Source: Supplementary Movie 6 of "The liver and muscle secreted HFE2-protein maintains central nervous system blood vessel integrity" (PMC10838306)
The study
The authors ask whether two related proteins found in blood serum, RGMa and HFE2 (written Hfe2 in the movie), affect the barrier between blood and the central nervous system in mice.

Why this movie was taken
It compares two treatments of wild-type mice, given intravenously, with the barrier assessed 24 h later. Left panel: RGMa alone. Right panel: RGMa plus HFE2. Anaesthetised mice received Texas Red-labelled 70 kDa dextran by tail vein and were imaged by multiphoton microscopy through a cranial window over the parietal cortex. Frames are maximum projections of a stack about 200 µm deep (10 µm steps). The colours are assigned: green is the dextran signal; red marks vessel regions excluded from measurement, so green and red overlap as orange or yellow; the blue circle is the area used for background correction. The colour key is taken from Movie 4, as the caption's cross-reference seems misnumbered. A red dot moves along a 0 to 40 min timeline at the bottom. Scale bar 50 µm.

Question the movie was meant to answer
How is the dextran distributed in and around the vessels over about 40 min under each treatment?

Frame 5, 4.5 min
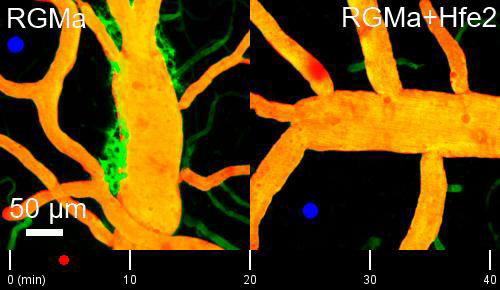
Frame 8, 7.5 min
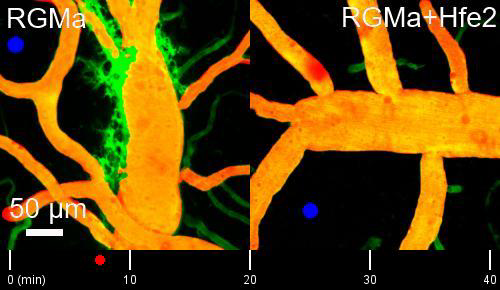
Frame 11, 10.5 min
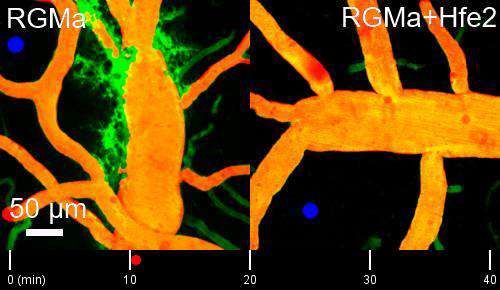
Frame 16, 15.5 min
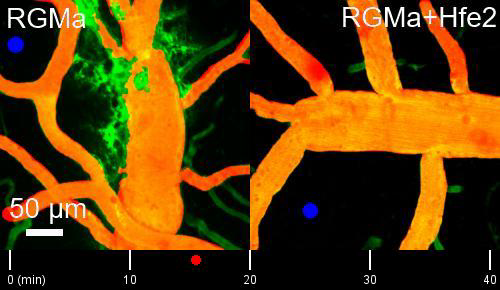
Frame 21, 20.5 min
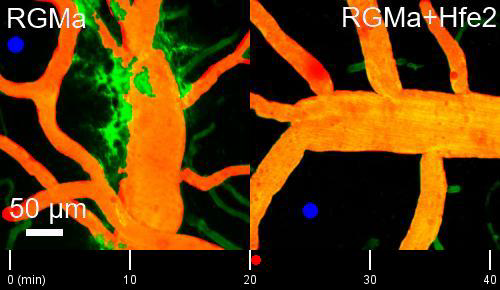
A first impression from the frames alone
Escaped dextran becomes brighter than the blood it came from, as if nearly whole plasma is leaking. Seen: the junction pool is brighter than the lumen within about a minute of appearing (5.5 min), and the later patches over the vessel reach about 1.6-2 times the lumen (earlier notes). Known: simple diffusion cannot raise free tracer above its plasma concentration, and the lumen signal is diluted by unlabelled red cells occupying nearly half of blood volume, so cell-free plasma should look somewhat under twice as bright as whole blood. Inference: the pool may be cell-free plasma delivered by bulk flow with little sieving of a 70 kDa molecule. That would favour gaps or large pores over slow, selective transfer. Later, a falling plasma level, retention in tissue or uptake by cells could add to the ratio. Haemoglobin absorption, detector saturation and the maximum projection could also distort it.

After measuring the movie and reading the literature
Leaked dye outshines blood; whole-plasma leak unproven
In all four leaking mice shown, dye that has escaped from surface brain vessels becomes brighter than the blood inside them, but projected and partly clipped pictures cannot show whether nearly whole plasma is leaking out.

The tests that would decide the plasma reading (raw single planes with a plasma reference, two dextran sizes, electron microscopy) cannot be run on this movie. What follows concerns brightness only.

Escaped dextran genuinely becomes brighter than the blood beside it. Measured against the starting lumen, such pixels occur in four of four leaking panels and none of four non-leaking panels. In three of the four leaking panels the excess was extensive while lumen brightness was still within 5% of its start; in the fourth the lumen fell too soon to tell. In the RGMa mouse the junction reached 1.38 times lumen at frame 6 and 1.56 at frame 8, and the lower pool was already 1.29 at frame 1. The typical pixel took 3 minutes, not one, and only 4.4% of initially dark pixels passed 1.1 times the starting lumen.

The later 1.6-2 times ratios come largely from the denominator, since the lumen fell from 178 to 100. Clipping limits the brightest spots, notably the junction at frames 8-9, but affects at most 8% of excess pixels at the end.

The reader argued that red cells dilute the lumen, so pure plasma would look almost twice as bright. These are maximum projections, which tend to pick plasma gaps. In a simple simulation six planes leave pure plasma only 0.94-1.23 times the lumen, though two planes still allow 1.33-1.73. Light loss in blood would push the ratio up. The excess therefore neither shows nor excludes whole plasma, and vesicles carrying plasma fluid could look alike (inference).

Brightness does suggest location: neuropil has too little extracellular space to outshine blood at plasma concentration, so the dye is probably in a fluid-filled surface space, or bound or taken up. The lattice with dark holes fits; pial deposits and wide leaky vessels are documented only in Hfe2-deficient mice. The lower pool faded faster than blood while others persisted, so both drainage and retention are possible. Automatic gain remains unresolved.

The paper already uses the phenomenon: its leakage statistic counts tissue pixels brighter than the vessel mode, plotted in Figs 1c and 4b, and Supplementary Fig. 14a shows bright RGMa leak spots by widefield. Claudin-5 loss makes junction opening plausible; fibrinogen is mixed, not significant against PBS in Fig. 4c but significant in Fig. 5f. No passage found makes a sieving claim. The observation is confirmed but not new; the mechanism is untested.

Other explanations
(a) Nearly whole plasma escaping by bulk flow through gaps (the reader's reading). For: early excess in 3 of 4 leaking panels; claudin-5 loss, PLVAP unchanged in cultured cells; fibrinogen deposits in RGMa mice. Against: RGMa versus PBS fibrinogen is n.s. in Fig. 4c, though significant versus PBS in Fig. 5f. The haematocrit argument is weakened by the maximum projection: in a simple simulation at haematocrit 0.45, six noise-free planes put the lumen at 0.89 of plasma, and pure plasma would look only 0.94-1.23 x the lumen across noise settings; with two planes 1.33-1.73 x. Observed excess of 1.4 x fits only the few-plane case or some optical loss in blood. Vesicles carrying plasma fluid, or diffusion into a closed space, would look the same. About 25% as the dominant route.
(b) Retention, binding or uptake of lysine-fixable dextran. For: top-left pool stays near 250 while lumen falls; perivascular uptake seen in muscle. Against: excess already present at 0.5-2.5 min; the lower pool fades. About 35% as a substantial late contributor.
(c) Optical loss inside blood dimming the lumen. Not testable here. About 40% as a contributor.
(d) Automatic detector gain lowering the lumen as leaks brighten. For: AAV8-Alb-cre lumen falls from 150 to 52 in about 12 min and RGMa lumen starts to fall as the junction clips. Against: lumen also falls in leak-free panels; RGMa noise variance/mean is 0.072 at frame 1 and 0.067 at frame 40, but dips to 0.051 between, so inconclusive. Gain cannot alter a within-frame ratio. About 25% for part of the lumen fall.
(e) Pure display or mask artefact: 0 of 4 leak-free panels show it, and bright leak spots also appear in widefield images. Under 5%.

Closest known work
Nearest: PMC10838306 (source, opened). Same phenomenon, used as its leakage statistic; left over is only the plasma/low-sieving interpretation, which is untested.
PMC7190919 (opened at passages): i.v. 75 kDa dextran leaks within minutes from inflamed muscle venules and is taken up by perivascular cells, which were excluded from analysis; different organ, no pool-to-lumen plasma argument in passages read.
PMC11017501 (opened at passages): two-photon 70 kDa dextran leak after stroke, extraluminal signal normalised to luminal, including subarachnoid leakage; no plasma claim in passages read.
PMC13661524 (opened at passages): paracellular leak confined to large subpial vessels in Huntington-model mice; similar location, small dye.
PMC9159795 (opened at passages): RGMa overexpression raises endothelial monolayer permeability to 4 and 70 kDa dextran; in vitro, no brightness ratio.
PMC11291892 (only title and opening of abstract): pial veins less often have dye-labelled perivascular space than arteries.

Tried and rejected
Display or mask artefact: rejected; 0 of 4 leak-free panels.
Falling plasma dye as sole cause: rejected for early pools in 3 of 4 leaking panels; it does account for most of the later ratio growth.
Wall-strip fading: withdrawn; largely movement out of a fixed box.
Clipping as a general explanation: narrowed; at most 8% of excess pixels at the ceiling at frame 40.
Noise test for gain change: inconclusive.
Ratio by time of first arrival, to see if new leaks track plasma level: later arrivals are mostly faint spread, so uninformative.
Red-cell simulation: one resolution and ideal optics; weakens but does not exclude the haematocrit argument, and the two-plane case still allows it (first run failed).
A masked vessel in Hfe2-dAlb turns ceiling-bright between frames 1 and 5, so masked vessels are not a uniform plasma standard; cause unknown.

